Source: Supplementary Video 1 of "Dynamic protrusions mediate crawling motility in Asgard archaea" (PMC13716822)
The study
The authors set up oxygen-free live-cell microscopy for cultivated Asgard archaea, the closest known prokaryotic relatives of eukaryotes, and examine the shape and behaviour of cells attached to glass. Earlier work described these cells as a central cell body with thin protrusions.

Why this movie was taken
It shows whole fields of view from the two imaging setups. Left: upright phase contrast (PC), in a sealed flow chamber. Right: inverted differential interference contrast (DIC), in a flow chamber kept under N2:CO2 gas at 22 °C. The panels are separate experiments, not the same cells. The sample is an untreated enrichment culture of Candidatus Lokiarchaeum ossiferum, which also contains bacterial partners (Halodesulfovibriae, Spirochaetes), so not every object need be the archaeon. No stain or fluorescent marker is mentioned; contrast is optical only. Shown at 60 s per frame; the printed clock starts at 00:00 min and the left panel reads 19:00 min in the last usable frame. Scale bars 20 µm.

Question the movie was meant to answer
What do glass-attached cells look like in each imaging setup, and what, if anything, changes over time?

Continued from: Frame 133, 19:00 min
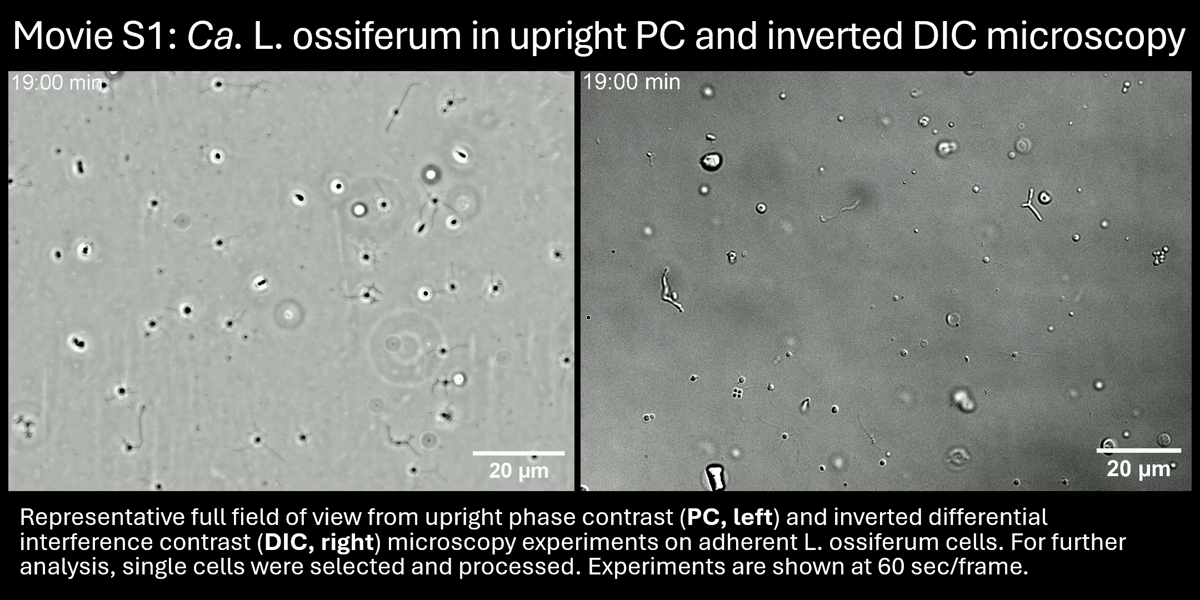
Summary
Attached Lokiarchaeum cells are compact bodies held to glass by thin arms that they rearrange within minutes. Arms often extended steadily: one upper-right arm grew from about 4 to nearly 11 µm (00:00–04:00) and one left of centre from nothing to nearly 10 µm (00:00–04:00), both close to 2 µm/min. Losses were gradual or completed within a minute; five cells lost a long arm at 02:00 while others extended. Processes also budded side branches (06:00), and one branch gripped the glass and kinked its parent shaft (08:00), which straightened again at 15:00. Most bodies held still, with exceptions: about 1.3 µm at 05:00, about 4.5 µm in the upper-edge cell over 15:00–17:00, and about 3 µm then 1 µm in the near-top cell at 18:00–19:00, which drew out a rear tether. Lokiactin turnover, membrane tension or both probably act against reversible adhesions; no molecule was visible. Haloed rods and round cells, probably mostly bacteria, pivoted, settled and detached. I saw no clear division.

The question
The movie answers this partly. In phase contrast, attached cells have bodies of 1–2 µm with several short arms or a dominant process of about 10 µm or more. Their shape is dynamic throughout, and some bodies move. In DIC, process-bearing cells are fainter but behave alike: a forked process became straight at 04:00, exceeded 14 µm, shortened at 16:00, and its body then shifted about 2.5 µm the other way; another body's two lobes moved apart along its arm (07:00). The thick kinked and branched forms barely change, and their identity is unknown. One image per minute cannot by itself separate growth or retraction from bending or tilting. For the upper-right cell, a 2-s recording from the same study (Supplementary Video 3) shows gradual extension, then curling and withdrawal within about 20 s. Separate experiments prevent a direct comparison of setups.

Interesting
First, cells may haul themselves along anchored arms. At 15:00–19:00, front attachments stayed nearly still while spans shortened and rear arms followed or were drawn out. I am fairly confident of the movement, less of its cause. The study's drug series with the actin-severing toxin swinholide A shows arms turning curved and wavy at high dose, which fits a role for actin in their shape; measuring body movement under the drug, and laser cutting of front or rear arms, would test active pulling.

Second, arms may behave partly as membrane tubes under tension: a side branch kinked its shaft at 08:00, two arms seemed to share a stalk at 10:00, and the kink straightened at 15:00. Confidence is moderate for tension, low for merging, since overlap looks similar. Optical tweezers could measure force; a membrane dye would separate merging from overlap.

Third, arms sometimes reached haloed or oval neighbours (07:00, 09:00, 19:00), possibly aiding metabolite exchange. Confidence is low: the oval wanders several µm within seconds at higher frame rate, so contacts could be chance. Comparing contact frequency and duration with randomised positions, then identifying partners by FISH, would test this.

